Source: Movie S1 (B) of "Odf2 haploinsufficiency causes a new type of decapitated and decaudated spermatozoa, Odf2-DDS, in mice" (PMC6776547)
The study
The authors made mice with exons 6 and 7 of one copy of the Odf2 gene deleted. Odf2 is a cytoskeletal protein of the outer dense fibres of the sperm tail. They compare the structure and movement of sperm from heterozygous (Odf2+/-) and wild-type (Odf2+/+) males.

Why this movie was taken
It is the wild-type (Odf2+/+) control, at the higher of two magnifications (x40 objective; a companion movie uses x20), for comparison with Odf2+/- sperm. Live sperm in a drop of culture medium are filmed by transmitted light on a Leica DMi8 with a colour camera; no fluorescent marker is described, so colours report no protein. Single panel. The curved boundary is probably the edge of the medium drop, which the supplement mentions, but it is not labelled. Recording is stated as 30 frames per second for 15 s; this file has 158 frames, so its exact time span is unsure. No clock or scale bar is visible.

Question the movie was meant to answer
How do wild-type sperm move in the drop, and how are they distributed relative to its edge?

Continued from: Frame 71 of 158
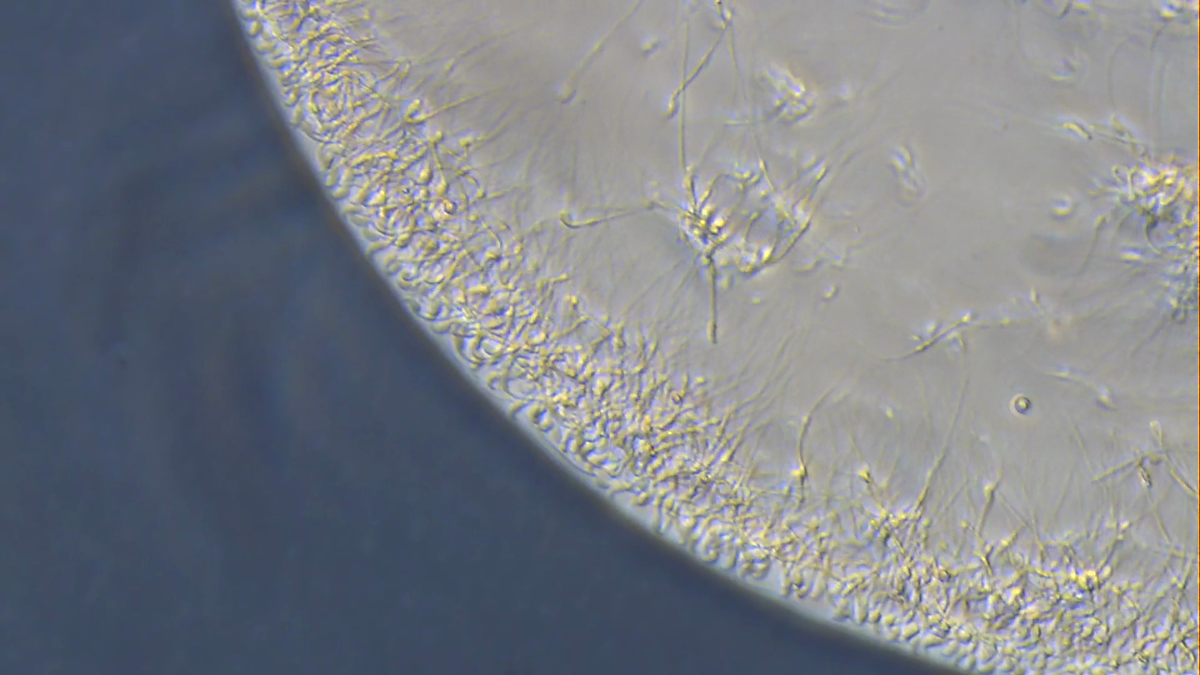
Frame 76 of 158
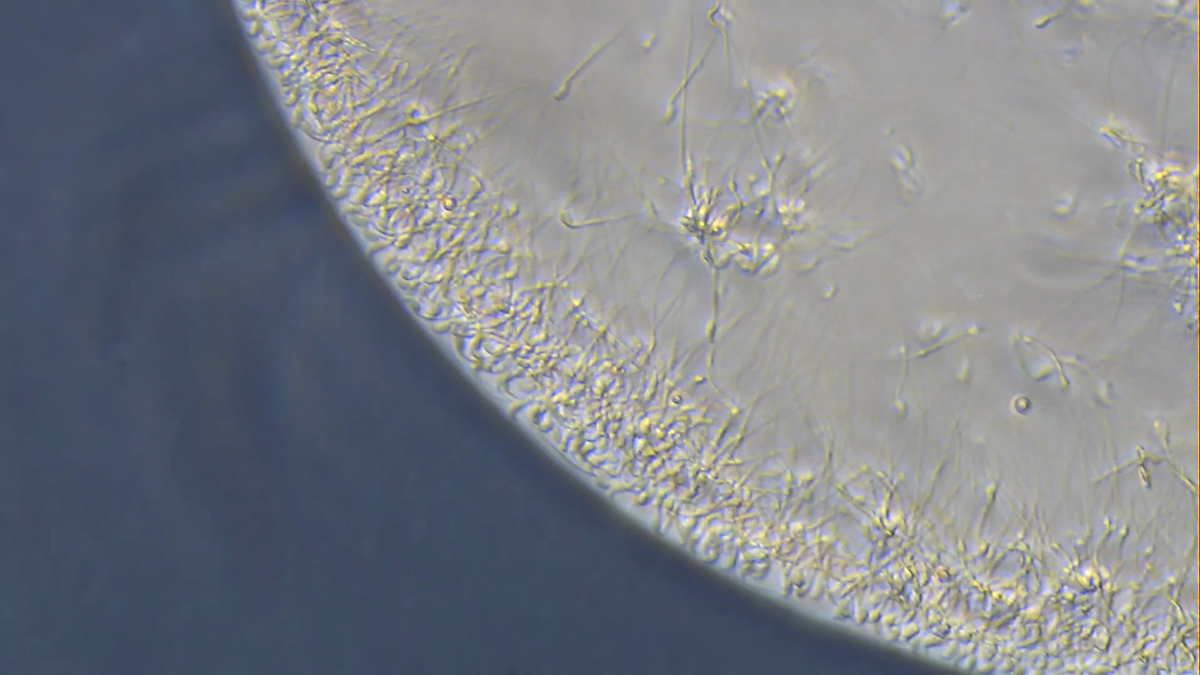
The contact between the band sperm and the immotile cell turns out to be brief. The band cell's long tail still reaches the straight midpiece one frame in, then disappears, having swung or lifted out of focus. The immotile cell stays, but its far, head-like end dips, so its angle becomes clearly shallower, while its near end and the round particle hold still. It therefore seems to pivot about its near end, where other cells cross it. Release of a pull could explain this, but companions curling close against both sides of it could also be pushing it. By the end, one companion bends down from its near end.

Between that group and the particle, a motile cell comes into focus, blurs, folds and ends as a clear arch. The bright end beyond the particle barely moves throughout, which supports anchorage there, and the arch is plainly a separate cell.

At the band, several neighbouring shafts rise toward the interior, curve together and part again, so crowded cells keep bending without leaving. The central clump's core holds.

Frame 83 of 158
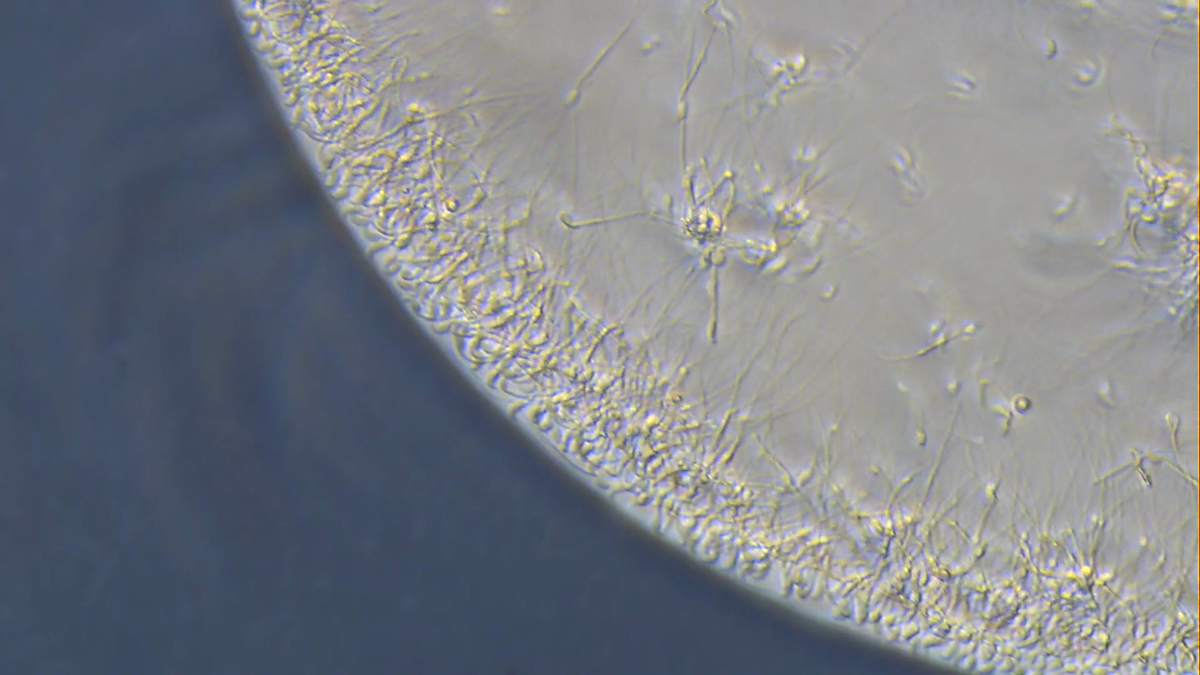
A motile sperm closes on the round particle and then works against it without moving it. The cell that ended as an arch folds sharply, blurs, and after a brief overlap with another shaft, one shaft reaches the particle; by the end a hooked form lies against its near side. If this is one cell, its axoneme kept producing strong bends while it shifted less than a body length. The unmoved particle again looks stuck down.

The immotile sperm's straight midpiece blurs and steepens midway while the particle stays sharp, then returns to focus at nearly its old angle. Its anchorage therefore seems to let it pivot or lift, probably pushed by the companion that crosses it just beforehand. The bright ends below it and beyond the particle hold their places as neighbouring shafts change, further supporting anchored cells.

At the band's inner side, one bright knob also holds position while tails around it sweep inward and fade. The central clump's core holds.

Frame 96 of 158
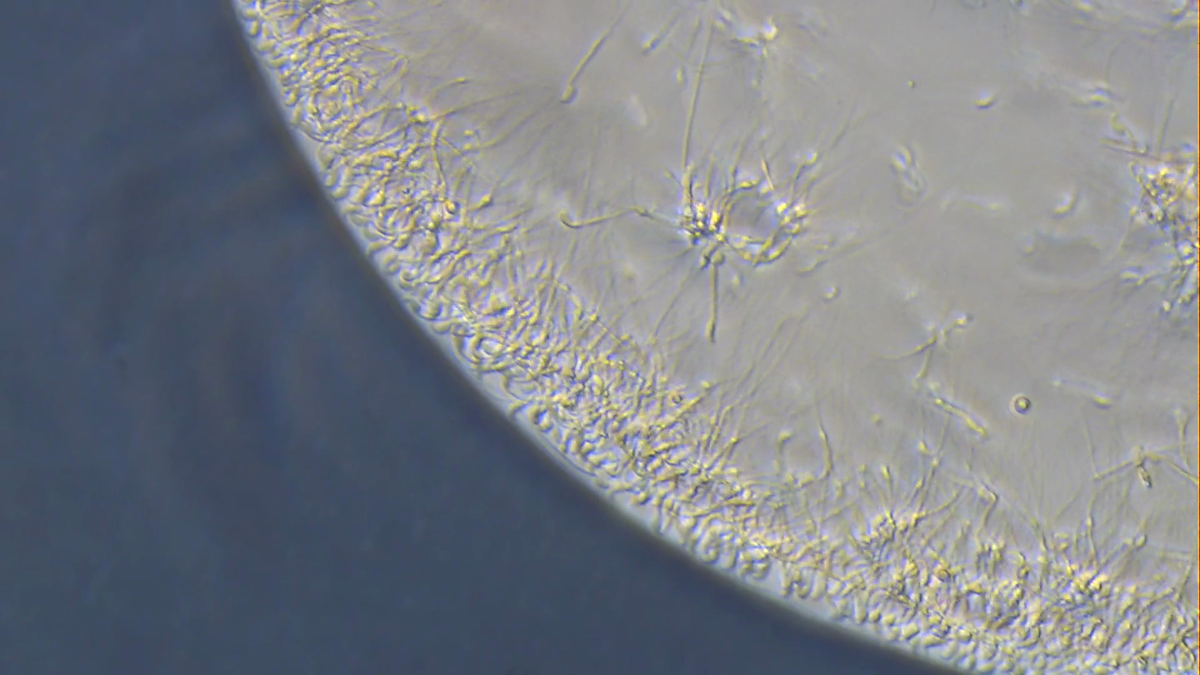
At least two live sperm now hang from the immotile one by separate shafts, each bending on its own. The bright end below the midpiece is the outer tip of one short shaft. A second, longer cell first curves to the round particle, loses that contact within a few frames, folds back into a V, and ends pointing past the particle's near side. Several times both shafts run side by side up to the midpiece with their bright ends outward, so both are probably tethered there by their tails. At the end they lie almost end to end and look jointed, probably by overlap. Bending by each axoneme seems to swing the cell about its tether without freeing it. The particle holds still throughout.

Beyond the particle, the other bright end keeps its place while its shaft repeatedly appears and fades, as expected for an anchored cell beating through the focal plane.

The band's inner knob also stays put as its thin outer part reaches inward, fades and returns. The central clump spreads around an open gap, but its core and the crowded rim hold, so beating still yields little net travel.

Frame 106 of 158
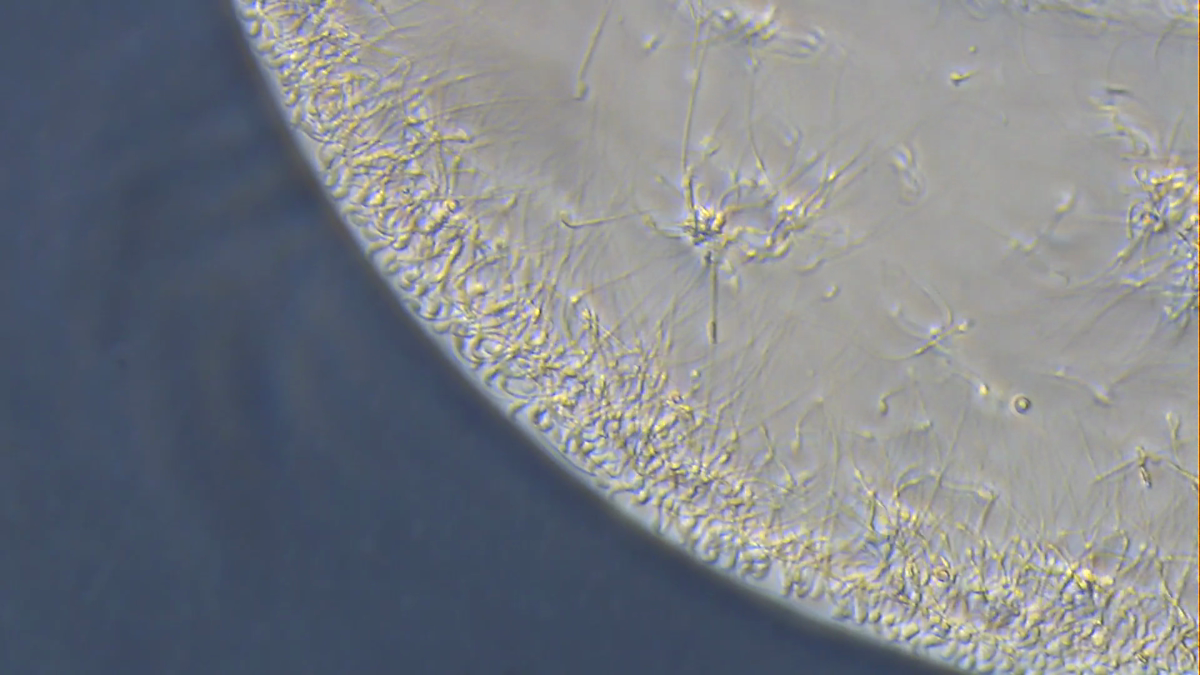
One motile sperm near the immotile cell goes through a strong bend and recovery, ending beside the round particle. It curls into a hook, then a narrow hairpin with its bright end at the turn, straightens, arches the other way and finally lies as a shaft running back toward the immotile sperm. Reversals like this fit dynein sliding alternating between opposite sides of the axoneme. The bright end first draws back, then climbs along the unmoved particle's near side, so the cell swings and shifts slightly but gains little distance.

Early in this sequence a clear gap opens between this cell and its neighbour's shaft on the straight midpiece, supporting two separate cells. At the end a hooked, bright-tipped piece remains below the midpiece, probably that neighbour.

The bright end beyond the particle and the band's bent inner knob hold their places while nearby shafts change, again suggesting anchorage. The immotile midpiece, the central clump's core and the crowded rim also persist.

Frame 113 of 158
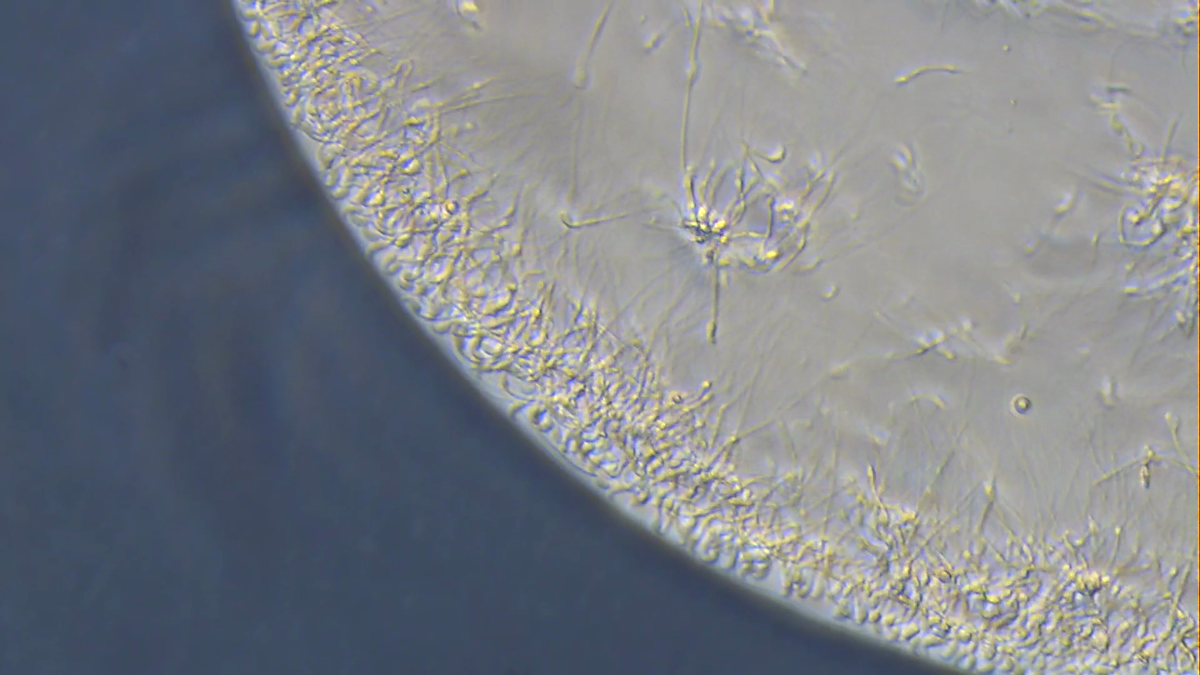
The motile sperm beside the round particle swings back to the immotile cell, so its strong beating again gains little distance. Its bright end touches the particle, draws back, briefly sits next to a second bright end, then withdraws until its shaft leads from the straight midpiece's far end. It bends there into a hook and folds again as it fades. That return again fits a lasting tangle or tether, although two cells may have been swapped during the blurred moments.

On the opposite end of the immotile sperm, a wavy shaft comes into focus late and then straightens toward the band. It is thicker than the immotile cell's own fine tail, which shows in its usual place just before, so it is probably the bright-tipped neighbour beating there.

Beyond the particle, the anchored cell alternates between a slanting shaft and a blurred upright form about nearly the same point, fitting a beat against a held end. The band's inner knob likewise stays put as its free part sweeps. The central clump's tails flex and the rim stays crowded.

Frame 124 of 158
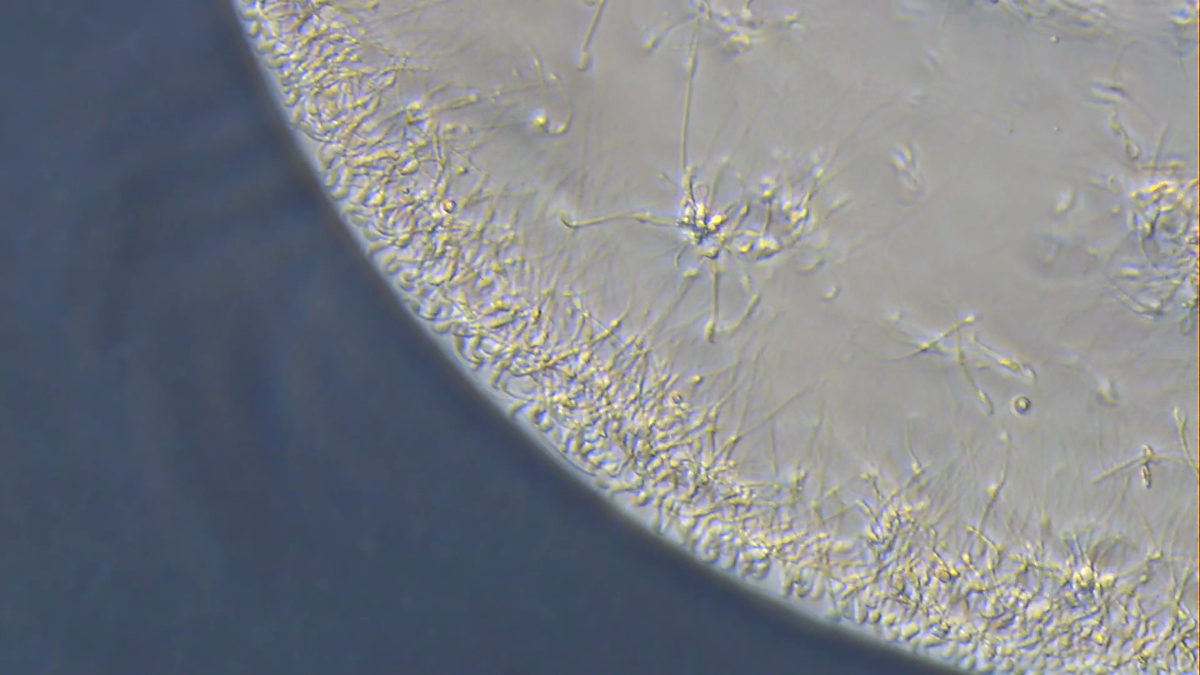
A sperm now makes what looks like real headway, a contrast to the tethered cells. A bright, blurred cell enters along the inner side of the band, beyond the central clump, and is farther along in almost every frame, covering a little more than two midpiece lengths. It ends as a bright leading end with a strongly curled tail. Its axoneme is probably driving it, since the particle and the clump's core stay put, though blur leaves some doubt that it is one cell throughout.

At the immotile sperm, one motile companion swings out toward the round particle, arches, hooks its bright end and straightens. Midway, a second shaft comes into focus and swings down beside the particle. At the end both reach away from the straight midpiece, bright ends outward and shafts crossing near it. If those ends are heads, this favours tangled tails. Over the last frames the immotile cell's head-like end, which had stayed dipped, lifts to about its original angle, so its pivot is not a one-way slip.

The cell beyond the particle and the band's inner knob keep their anchor points as their shafts sweep. The crowded rim persists.

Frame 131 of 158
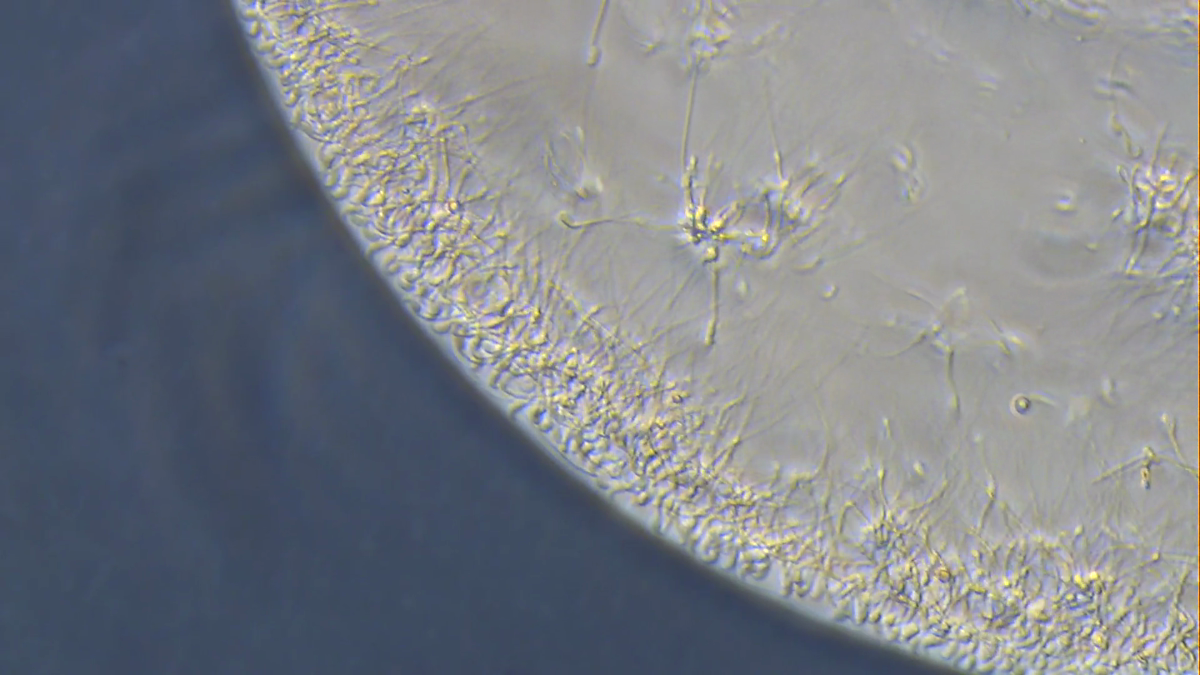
The sperm held at the immotile cell keep bending without breaking free. The second companion shows a straight shaft with a sharp, head-like end pointing outward, then vanishes within a frame, probably by tilting out of focus. That again fits cells held by their tails. The first companion hooks beside the round particle and straightens. Later two shafts curve down from the group, one toward the particle, one the opposite way, before a single shaft hangs almost straight. At the very end the immotile midpiece itself blurs and appears steeper while the particle stays sharp, consistent with a pliant anchor being pushed or lifted.

Beyond the particle, another motile sperm seems to come in over the anchored cell, shows a sharp hook on top of its bright end, and moves on toward the particle. The anchored bright end is still in its old place once the newcomer has passed, so it was not dislodged.

The cell travelling inside the band advances again, toward the central clump's outstretched side arm, but blurs at the end, so continued headway is likely rather than certain. The clump's core and crowded rim persist.

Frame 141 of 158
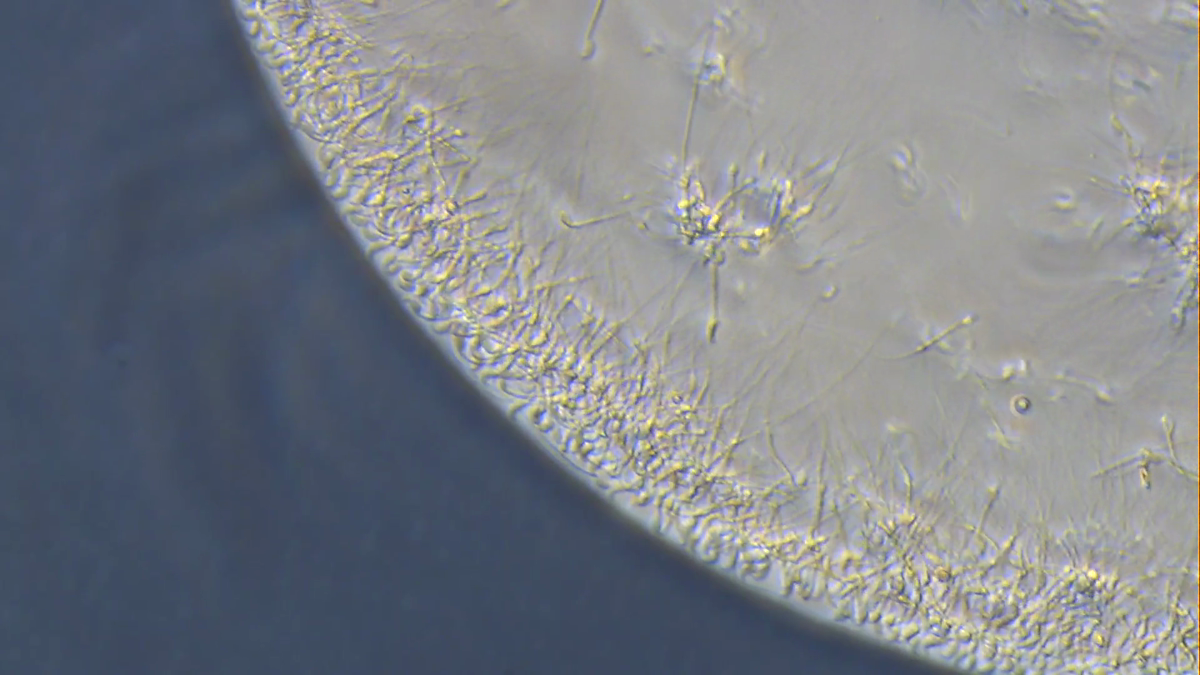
At least three live sperm now seem to be held at the immotile one. As its straight midpiece returns to focus near its usual angle, three shafts spread from it: one hanging down, one nearly straight and one arched toward the round particle. Two then line up side by side. Near the end a shaft hooks above the particle. Their axonemes still bend strongly, yet the cells stay within reach of the midpiece, so tail tangling remains plausible.

The motile cell that came past the anchored sperm works its way around the particle: its bright end lies first on the far side, then sweeps to the band side, and a blurred shaft slants there at the end. The particle does not move. The cell beyond it stays at its old anchor point, its shaft reappearing from time to time.

The travelling cell inside the band advances to the central clump's near side, nearly five midpiece lengths from where it appeared, then can no longer be picked out. It may have been caught there, which would let clumps grow by collecting swimmers, but it could also have left focus. The clump's core and crowded rim persist.

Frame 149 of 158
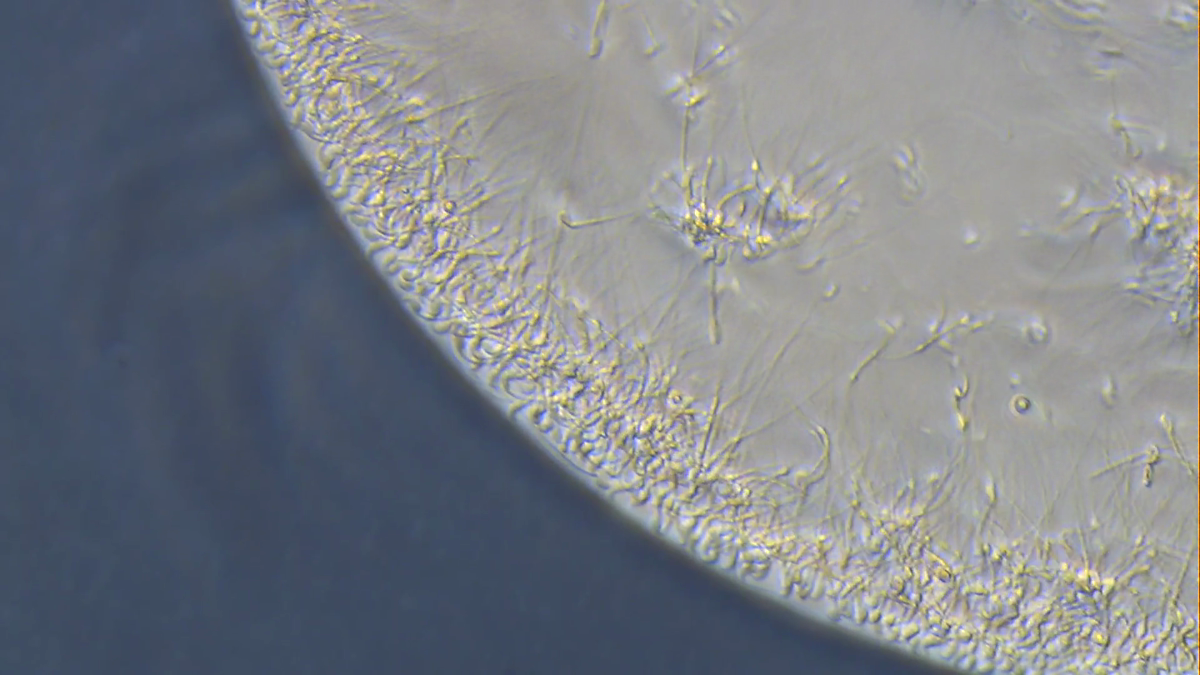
Two live sperm held at the immotile one now bend independently, each in view at the same time. From beneath the middle of its midpiece, one shaft hooks down toward the band, blurs, then hangs with a wavy, bright-ended tip, while another spreads from the far end into a broad arch above the round particle and draws back to a rounded bright end. Each axoneme is evidently generating its own bends, yet neither cell leaves and the straight midpiece mostly keeps its angle, so bending alone does not always shift its anchor.

A further sperm comes into view between the band and the midpiece's near end. It curls into a hook, straightens and finishes with its bright end beside that near end. This may be a newcomer being caught, but a band cell swinging inward, or overlap, is equally possible.

The bright end beyond the particle blurs and returns near its anchor point. The central clump's core and the crowded rim persist.

